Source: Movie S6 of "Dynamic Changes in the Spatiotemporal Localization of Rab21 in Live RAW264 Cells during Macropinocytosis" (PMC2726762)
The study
The authors film living mouse RAW264 macrophages during macropinocytosis, in which ruffles of the cell surface form circular cups that close into large fluid-filled vacuoles called macropinosomes. They compare fluorescently tagged Rab21 with other tagged Rab proteins, phosphoinositide probes and a lysosomal membrane protein.

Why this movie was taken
It compares Rab21 with Rab7, a known late endosome marker, in the same cell. Cells co-express CFP-Rab21 (shown red) and YFP-Rab7 (shown green); overlap looks yellow. They were serum-starved for 2 h, then stimulated with M-CSF, which enhances ruffling and macropinocytosis. Left panel: phase contrast. Right panel: merged Rab21 and Rab7 fluorescence of the same field. Imaging is by inverted epifluorescence microscope, with images 10 s apart; some movie frames are repeats. The frames shown have no clock or scale bar. An arrow is drawn on the fluorescence panel in some frames; in the matching figure, arrows point to a macropinosome.

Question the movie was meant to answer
Do Rab21 and Rab7 appear on macropinosomes, and if so, when is each present relative to the other?

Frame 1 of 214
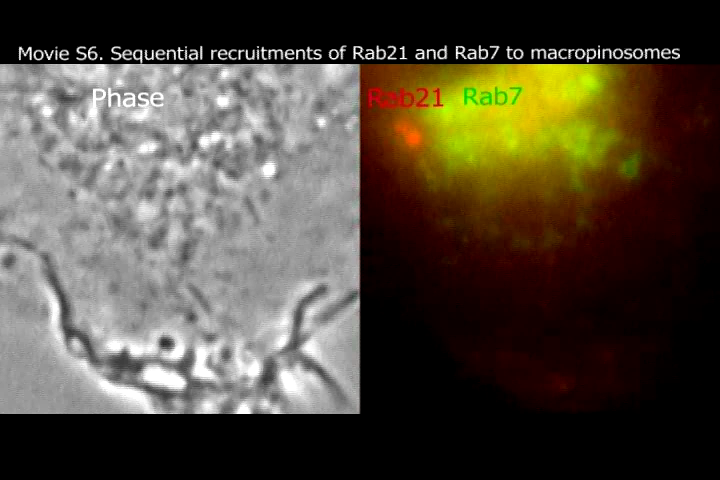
The macrophage is ruffling strongly at one margin, where actin-driven folds of plasma membrane can curl into cups, close and trap medium in macropinosomes. Folded membrane shows as dark, curved ridges in phase contrast, with bright gaps between them that may be fluid-filled cups, though one frame cannot show whether any has sealed. Behind this margin lies a thin, organelle-poor lamella, whose few dark rods are probably mitochondria, and then the thicker cell centre, crowded with vesicles.

In macrophages generally, new macropinosomes move inward and mature by exchanging membrane proteins. Rab GTPases bind membrane in their GTP-loaded form and recruit effectors for fusion, transport and sorting; Rab7 marks late endosomes and directs them toward lysosomes. The experiment asks whether Rab21 shares the macropinosome membrane with Rab7 or occupies it at a different stage.

At present both Rabs are concentrated centrally, but out-of-focus light from this thick region means their overlap does not prove shared membranes. Some compartments are already distinct: a small ring-like structure beside the cluster carries mainly Rab7, whereas bright spots on the opposite side carry mainly Rab21. The ruffling margin has only faint Rab21 and no clear Rab7, and no Rab-coated macropinosome is evident there yet.

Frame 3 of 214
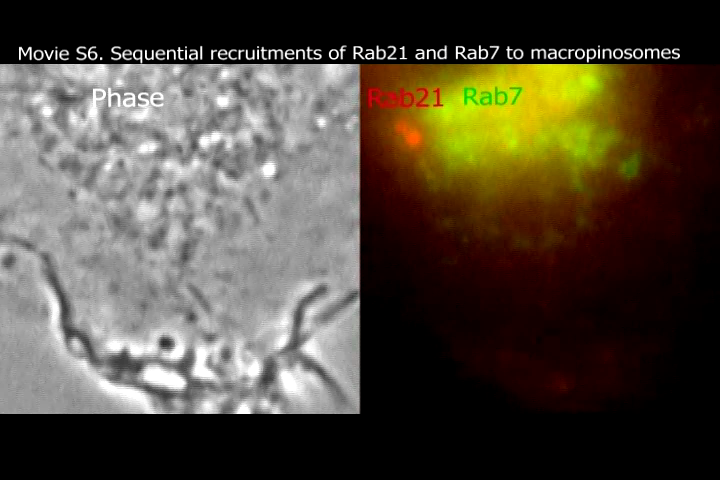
The macrophage shows no detectable change over this interval: every ruffle fold, lamellar rod and central vesicle keeps its place and shape. The Rab21-rich spots and the Rab7-rich ring beside the central cluster are also unchanged. Ruffles driven by actin turnover usually alter visibly within 10 s, and small vesicles jitter, so such complete stillness most likely means that these frames repeat one exposure, rather than that the cell has paused. The interval therefore says nothing about how stable either Rab is on its membranes.

The starting condition stands: the ruffling margin has faint Rab21, no clear Rab7 and no Rab-coated vacuole. That faint Rab21 signal cannot yet be assigned to a compartment; it could be cytosolic protein in the thicker, folded margin or Rab21 on small vesicles there.

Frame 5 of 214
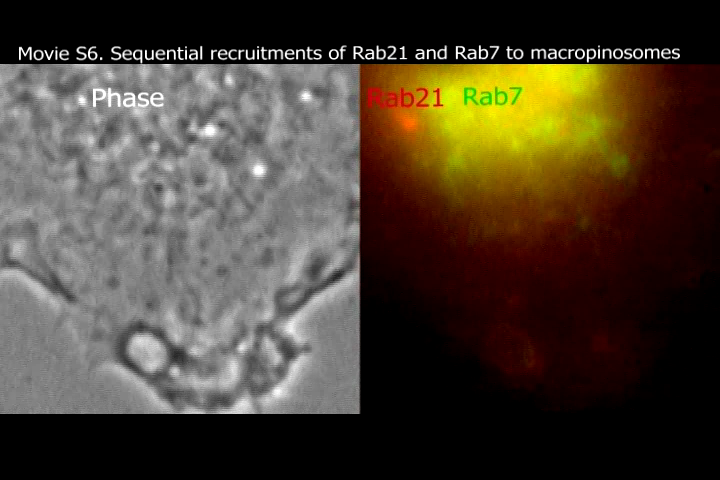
The macrophage now has a circular structure at its ruffling margin, the form expected of a macropinocytic cup or a macropinosome that has just closed. A thick, phase-dark wall surrounds a bright, probably fluid-filled lumen where there were only irregular folds and gaps. The curling itself was not recorded: organelles throughout the phase image are displaced and its contrast changes, far more than between later exposures, which points to a refocus, or a longer gap than 10 s. The same Rab7-rich ring and Rab21-rich spots show that it is still the same cell. Actin assembly probably curled the ruffle round, as in macrophages generally, though actin is not labelled here. Phase contrast from above cannot show whether the opening has sealed. A smaller, less regular loop beside it may be another cup, and a small phase-bright vesicle lies against its wall.

Faint Rab21 signal now partly outlines the large circle, strongest on the side facing the neighbouring folds, while Rab7 is not detectable there, although the display cuts very faint Rab7 to black. This hints that Rab21 arrives at or before closure, but the thick wall also holds more cytosol, so a brighter, continuous rim is needed to show recruitment.

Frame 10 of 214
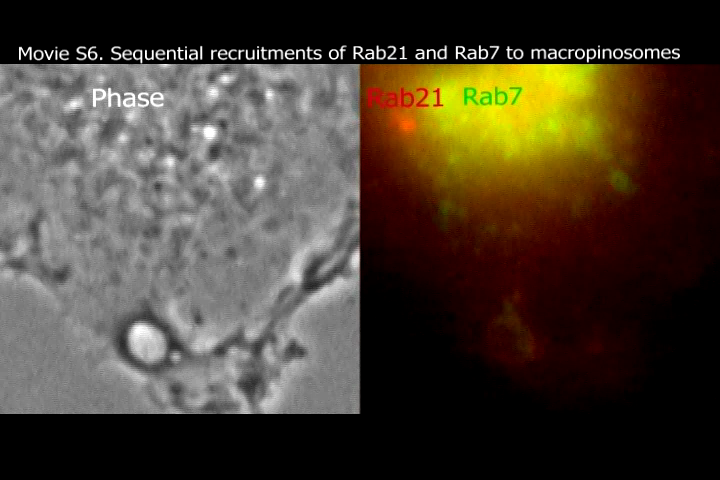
The large circular structure is now probably a sealed macropinosome, since it keeps its place and its lumen becomes brighter and more evenly round while the ruffles beside it are remodelled. The neighbouring folds have thinned and shifted, and the smaller loop I thought might be another cup has lost its outline. It probably collapsed back into the surface without closing, as many cups do in macrophages. Closure of the large vacuole is still inferred, because phase contrast cannot show the fusion itself.

The signal beside the vacuole has become a brighter, uneven patch along its inward side and the side facing the folds, and it now looks mixed rather than purely Rab21. It may be both Rabs arriving on vesicles or membrane. However, the dark cytoplasm-rich collar lies in the same place, so pooled cytosolic protein could explain it. Without a continuous rim, Rab7 recruitment is not established. The deeper Rab7-rich ring persists.

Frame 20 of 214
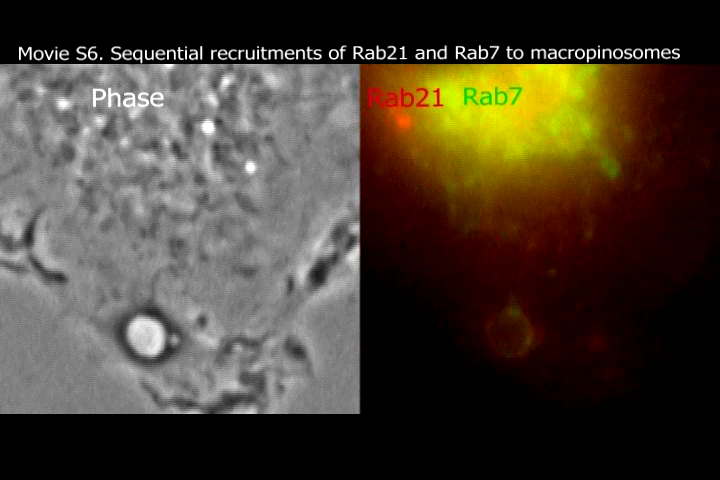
The macropinosome now carries a Rab-positive coat: a thin, nearly complete fluorescent rim replaces the one-sided patch and follows the edge of its round lumen. Because the rim is narrower than the dark collar, Rab proteins on the limiting membrane now explain the signal better than the pooled cytosol I considered before. Sharper focus than moments earlier also helps reveal it, so recruitment may have begun before it became visible.

Rab21 runs round the whole rim. Rab7 is lopsided: it lines the half facing the cell centre and the neighbouring folds and is almost absent from the opposite half. That could be late endosomal membrane docked along one side or an early Rab7 domain. The two Rabs therefore probably overlap on part of the vacuole, with only Rab21 on the rest, which suggests that Rab21 coats the vacuole before Rab7 has spread round it.

The dark bridge to neighbouring folds has thinned and the vacuole stays round, further supporting closure. The small bright vesicle that has sat beside it since it appeared still abuts it, but fusion is not visible.

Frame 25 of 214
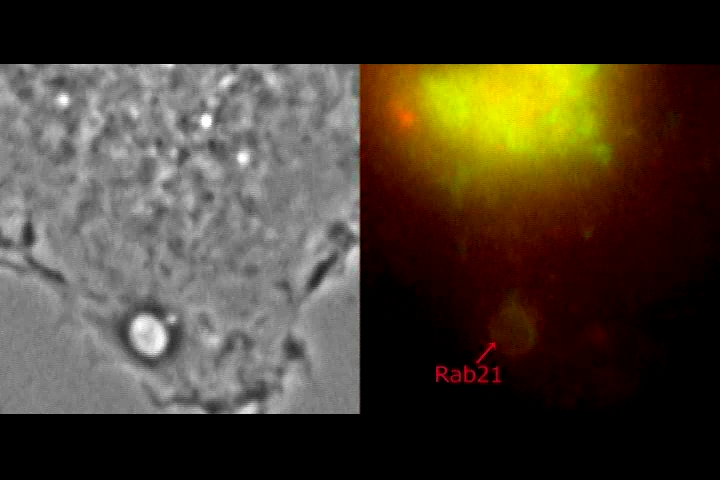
The macropinosome keeps its Rab coat and stays sealed-looking at the cell edge, with a round, bright lumen, while the ruffles beside it thin and rearrange. The authors' arrow now labels this vacuole as Rab21-positive, in line with Rab21 sitting on its membrane. However, the rim has blurred into a faint, mixed-signal disc, probably because its membrane has moved slightly out of focus; the total signal of each Rab over the rim is nearly unchanged, so neither has left.

Rab7 remains lopsided through the blur, still stronger on the half facing the cell centre and the folds than on the opposite half. This persistence suggests a lasting one-sided Rab7 association, either a domain of the vacuole or vesicles held against it, though a strong, complete Rab7 coat has not developed.

The small phase-bright vesicle has shifted around the vacuole toward its inward side yet remains separate, which suggests tethering or chance contact rather than completed fusion. The deeper Rab7-rich ring has moved closer to the central cluster and is harder to resolve.

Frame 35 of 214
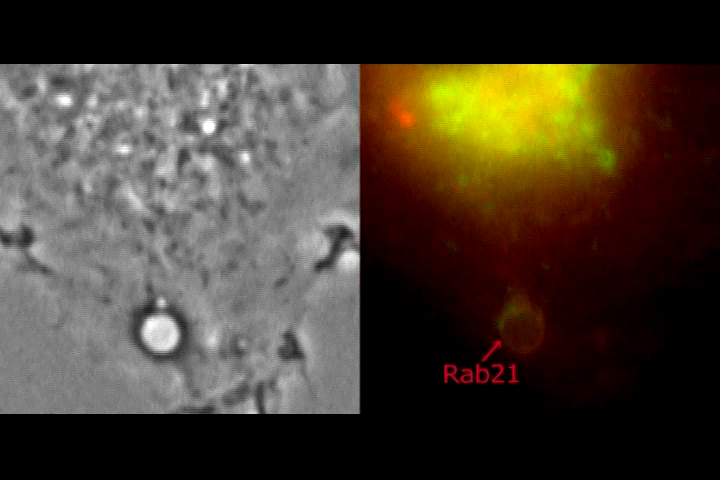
The macropinosome is rounding up and holding its Rab coat. Its slightly oval lumen has become nearly circular without obvious shrinkage, as expected when a sealed vacuole is freed from the pull of the surrounding ruffle, and it has shifted a little away from the adjacent cell margin. As focus returns, a thin rim reappears around it, supporting blur rather than Rab loss as the reason it faded.

Rab21 is close to even around the rim, while Rab7 is several-fold stronger on the inward side than on the outward side and has left the fold-facing flank. The two signals line up elsewhere on the vacuole, so misalignment does not explain this difference. Rab7 is therefore concentrated at the pole facing the cell centre, as an early domain or as late endosomal vesicles pressed against it.

The small phase-bright vesicle has travelled round to the inward pole and stays in contact without visibly fusing. The Rab7-rich cap lies there too, so this vesicle may carry Rab protein and may be tethered. The deeper Rab7-rich ring is resolved again, so it has not merged into the central cluster.

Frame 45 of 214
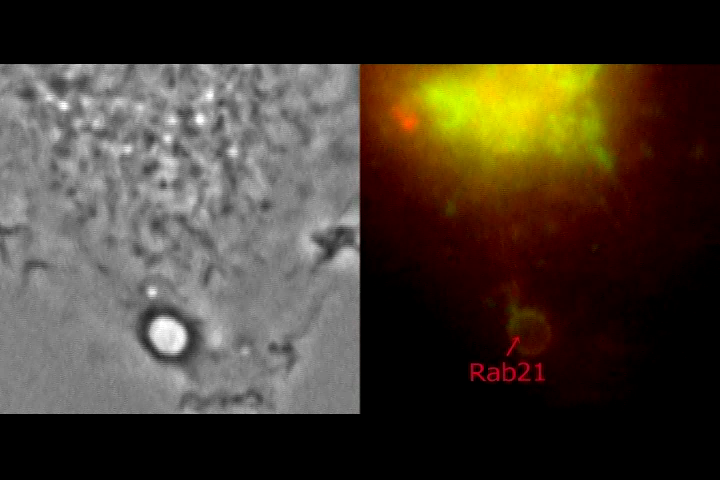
The macropinosome keeps its Rab coat while the small phase-bright vesicle pulls away from its inward pole, leaving a visible gap. The vesicle has therefore not been absorbed, so the contact I called possible tethering was reversible, or they only overlapped in projection.

The faint cap at that pole has drawn out into a narrow, mixed-signal extension reaching toward the vesicle's new position. It could be a membrane tubule from the macropinosome, as macropinosomes elsewhere use to recycle membrane, or Rab-bearing vesicles in a row; a continuous membrane is not resolved.

Rab21 still contributes to the thin rim, and Rab7 still tints the inward side most, next to this extension. That may be late endosomal membrane gathering there, but Rab7 has not spread into a strong coat.

The lumen is slightly oval again, so the earlier rounding was not a lasting release from tension. The deeper Rab7-rich ring now looks like a streak, through deformation or a change in focus.

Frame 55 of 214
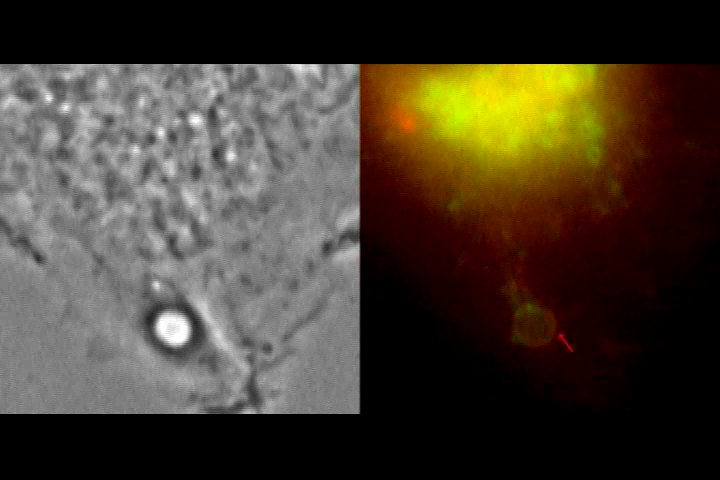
The macropinosome is gaining Rab7 locally while keeping most of its Rab21. Its thin rim is still nearly complete, but Rab7 roughly doubles on the outer part of the flank away from the ruffles, beyond the inward side where it was already strongest. Averaged over the whole rim the gain is only about a tenth, so this is a spread of Rab7 over more of the membrane, or of docked vesicles along it, and not yet a strong coat.

The inward extension persists and looks like a clump of Rab7-tinted spots, which favours clustered late endosomal vesicles over a single tubule, though neither delivery nor fusion is resolved. The small phase-bright vesicle returns to the macropinosome's edge and then separates again, so its contacts are repeated and reversible.

Beside the vacuole, the margin forms a straight phase-bright band, probably a fold or lamella edge, while the lumen becomes rounder and slightly smaller, by about 6% in diameter, perhaps the start of fluid loss. The deeper Rab7-rich streak now resolves into separate small vesicles, so it was probably a row of them rather than one deformed ring.

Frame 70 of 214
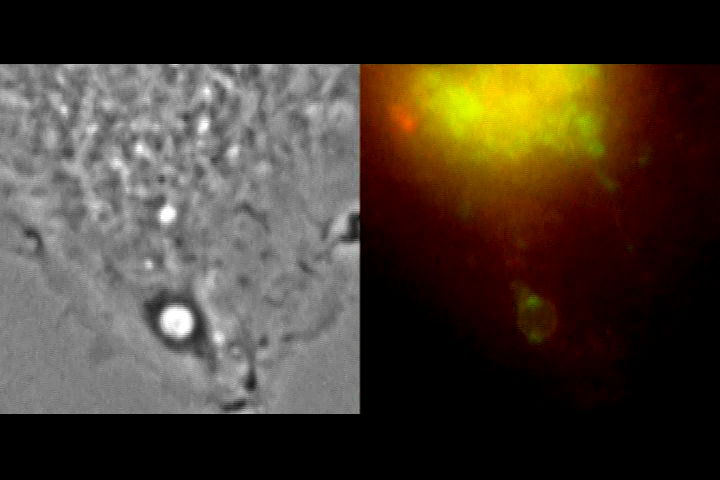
The macropinosome is acquiring Rab7 in patches. Rab7-rich spots now sit on its rim at the inward pole and at the opposite, outward pole, while fainter mixed signal between them indicates that Rab21 remains. Spots at both ends strengthen the case for Rab7 on or against this membrane. They could be local Rab7 domains or docked late endosomal vesicles; fusion is not resolved.

The inward extension has shortened into a cap against the vacuole, as if its clustered vesicles had drawn close or joined the membrane. The small phase-bright vesicle instead moves away toward the cell centre, so it is not being absorbed. Farther inward, a larger phase-bright vacuole becomes distinct without an obvious Rab rim; it may have moved into focus rather than newly formed.

The macropinosome is also shrinking slightly: its lumen loses about another 6% of its diameter, or roughly a sixth of its volume, as expected if fluid leaves it. It moves only about a third of its width inward, and the cell margin draws back by a similar amount, so this Rab7 gain precedes any clear transport of the vacuole itself. The straight margin band breaks into beads, probably as a fold collapses.

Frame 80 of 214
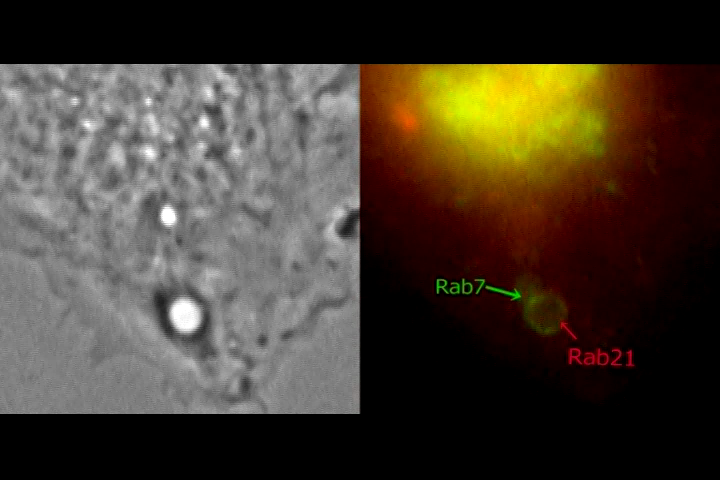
The macropinosome is gaining Rab7 around its whole membrane while most of its Rab21 remains. The two Rab7-rich polar spots first give way to a band along the flank away from the ruffles, and then Rab7 brightens round the entire rim, rising by about half overall. Such quick rearrangement suits mobile docked vesicles or shifting membrane patches better than fixed domains, so my earlier polar spots were not stable. The wider coat suggests that Rab7 is spreading through the membrane or loading onto it from the cytosol; rotation would move patches without raising the total, though sharper focus may add to it.

The authors' labels mark Rab7 at the inward side and Rab21 on the opposite rim, supporting coexistence with Rab7 strongest toward the cell interior. The inward cap now looks like a faint, Rab7-tinted loop against the vacuole, probably a late endosome or vesicle cluster; fusion is not resolved.

The vacuole shifts slightly inward with no clear shrinkage. The small phase-bright vesicle fades from view without reaching it, probably leaving focus.

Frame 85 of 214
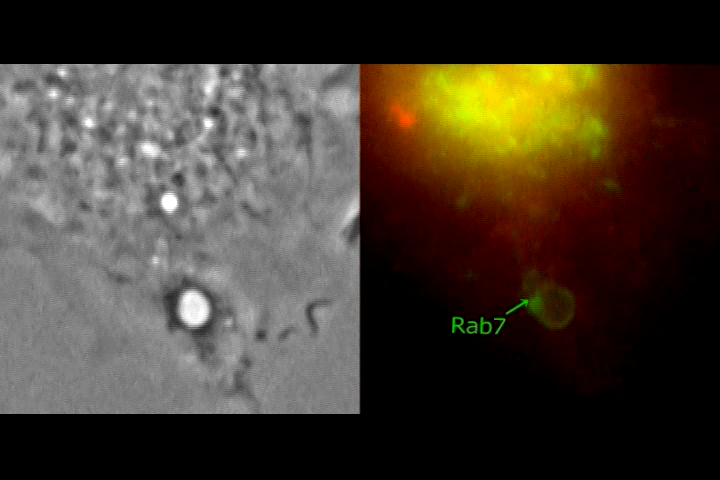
The macropinosome is losing Rab21 while its Rab7 coat persists. Rab21 signal on the rim falls to about half of the level it had while the Rab7 spots were at its two poles, although the surrounding Rab21 haze is unchanged, the Rab21-rich spots near the cell centre stay bright and focus is if anything sharper. Bleaching and blur therefore do not explain it; Rab21 is probably being inactivated and extracted, or carried off in membrane. The authors remove their Rab21 label just before this exposure, but the signal itself also drops. Some Rab21 still outlines the vacuole.

A Rab7-rich patch brightens just where the faint loop on the inward side meets the rim. This suits Rab7-bearing membrane docking there, or a local Rab7 domain forming on the vacuole itself; no opening between the two is visible. The mean Rab7 over the rim is about as strong as before, so the patch is more a redistribution than a further gain.

The macropinosome has moved slightly, mainly inward, without clear shrinkage. The thick collar on its outer flank has thinned, as if the cell margin around it is flattening. The larger, deeper vacuole has rounded up and also shifted inward, still without an obvious Rab rim.

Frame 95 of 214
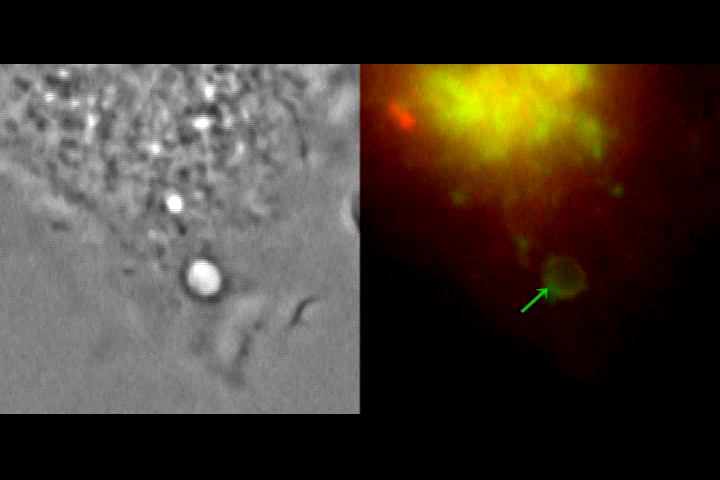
The macropinosome is now moving inward, covering a little more than its own width toward the cell centre, with the larger step first. Its broad, dark collar thins to a narrow ring as it leaves the flattening margin, so release from the surrounding folds probably helps. The edge of the cytosolic Rab21 haze draws back too, but by no more than about half as far, so retraction explains at most part of the move; microtubule motors could pull the vacuole, as in other endosomes.

The Rab7-rich patch shifts from the loop's contact site to the outer flank and brightens, then settles as a weaker crescent there while the coat as a whole keeps its Rab7. Separation from the loop shows that the patch belongs to, or is tightly attached to, the macropinosome. Its weakening could reflect Rab7 spreading through the membrane, a vesicle leaving, or defocus.

The inward loop stretches into a string and now sits as a separate Rab7-tinted cluster, so it was not stably docked. A thin Rab21 rim is still resolved, at roughly half its early strength, so Rab21 has declined but not gone. The lumen has not clearly shrunk, and complete fusion with the cluster is not shown.

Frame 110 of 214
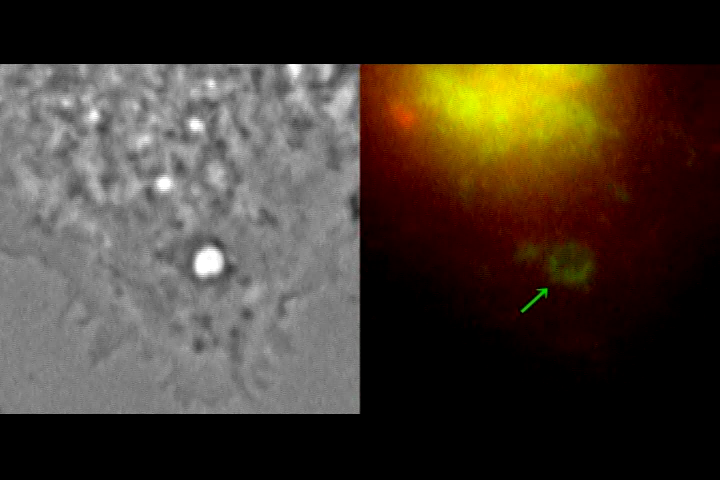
The macropinosome is extending Rab7 around its membrane while most of its Rab21 leaves. After the crescent at its outer flank fades, the rim sharpens into a nearly complete, Rab7-leaning ring, brightest on the flank facing the Rab7-tinted cluster. This suits Rab7 spreading around the vacuole better than one docked vesicle. The rim then blurs, as do the cell centre and the Rab21-rich spots. Even in the sharp view Rab21 on the rim is below half of its early strength, and at the end it is about a third, while Rab7 on the same rim, in the same exposures, stays high. Defocus alone would dim both, so Rab21 is probably dissociating; a little remains.

The vacuole moves up beside the cluster until their signals nearly touch, so the separation I noted was temporary; fusion is not visible. Its lumen stretches and then rounds up, with little change in size.

The macrophage's margin changes abruptly at the end: the old fold becomes indistinct, and a broad, fringed edge with dark spots behind it appears. Renewed actin-driven spreading could explain this, although a lower focal plane may also reveal existing lamella. The macropinosome now lies well behind that edge.

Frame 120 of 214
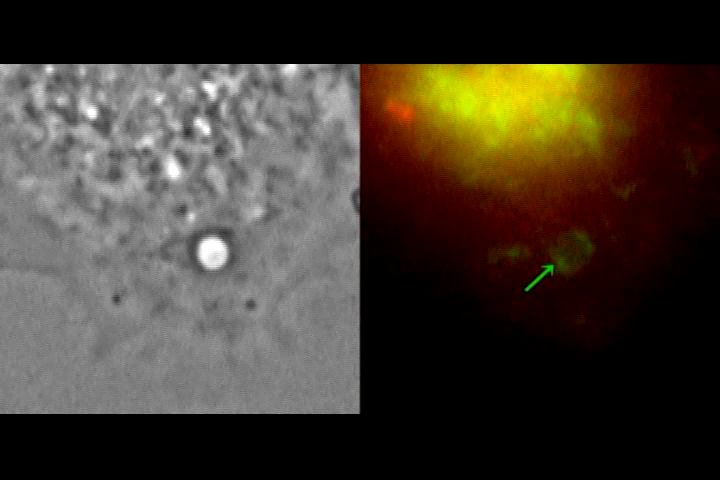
The macropinosome keeps a Rab7-leaning coat, weaker than before, while it drifts slightly farther inward. The rim stays nearly complete but uneven as the nearby Rab7-tinted cluster stretches, briefly breaks into pieces and draws away, leaving a clear gap. The rim therefore does not depend on that cluster overlapping it, which supports Rab7 being on the vacuole itself. Vesicles may still have exchanged membrane with it, but no fusion is visible.

Rab21 on the rim is now only about a quarter of its early strength. The haze around the vacuole is little brighter than when the Rab21 rim was clear, so a rim of that earlier strength would still stand out, and the Rab21-rich spots near the cell centre remain bright, which argues against bleaching. Most Rab21 has therefore left this membrane while Rab7 stays; a small residue cannot be excluded.

The lumen rounds up inside an even, dark collar without further shrinkage, so the macropinosome is probably a freely suspended vacuole. The fringed cell margin weakens over the next exposures as central vesicles change in focus, so focal shift now explains its appearance better than renewed spreading.

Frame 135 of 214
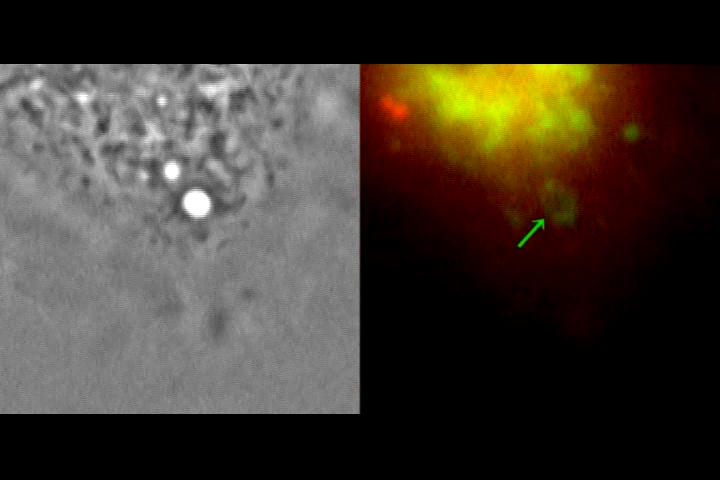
The macrophage is probably carrying the macropinosome actively toward its centre. The vacuole travels nearly two of its own widths inward, with one large step between smaller ones, and ends close to the smaller phase-bright vacuole, which barely moves. The edge of the faint cytosolic Rab21 signal also draws back, but less than half as far, so edge retraction or a focus change can explain only part of this movement. In other cells, the Rab7 effector RILP recruits dynein to draw late endosomes inward along microtubules (PMC6331085); that is not tested here.

A weak, uneven, Rab7-leaning rim travels with the vacuole, further evidence that Rab7 is on its membrane. No Rab21 rim of its former strength accompanies it; only a trace at the limit of detection remains, in line with the earlier loss. Faint Rab7-tinted fragments stay alongside without visible fusion, while a separate Rab7-rich spot appears near the cell centre, perhaps by entering focus.

The lumen elongates slightly and briefly, as if pulled, then rounds up slightly smaller; modest fluid or membrane loss is possible, but focus also changes. It has not fused with the neighbouring vacuole.

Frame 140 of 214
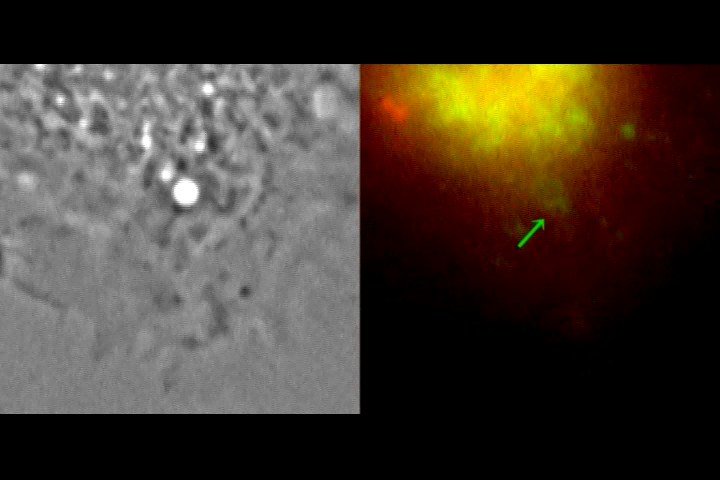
The macropinosome continues inward and closes about half of the gap to the smaller phase-bright vacuole, which moves only slightly. Two separate lumens are still visible, so the vacuoles are approaching or perhaps tethering, but they have not fused. In macrophages, such contacts can precede fusion with other macropinosomes or late endosomes, though the smaller vacuole still has no clear Rab rim to identify it.

The macropinosome's lumen looks slightly smaller, which fits slow loss of fluid and membrane. However, focus has shifted: lamella texture and the cell margin reappear, as they did before, and the Rab-positive centre and isolated Rab7 spot blur. The lumen's apparent shrinkage is therefore uncertain, and the weaker Rab7-leaning rim, now nearly lost in central haze, does not show that Rab7 has left. For the same reason the lack of a Rab21 rim in this view adds nothing; the case for Rab21 loss rests on the earlier, clearer exposures.

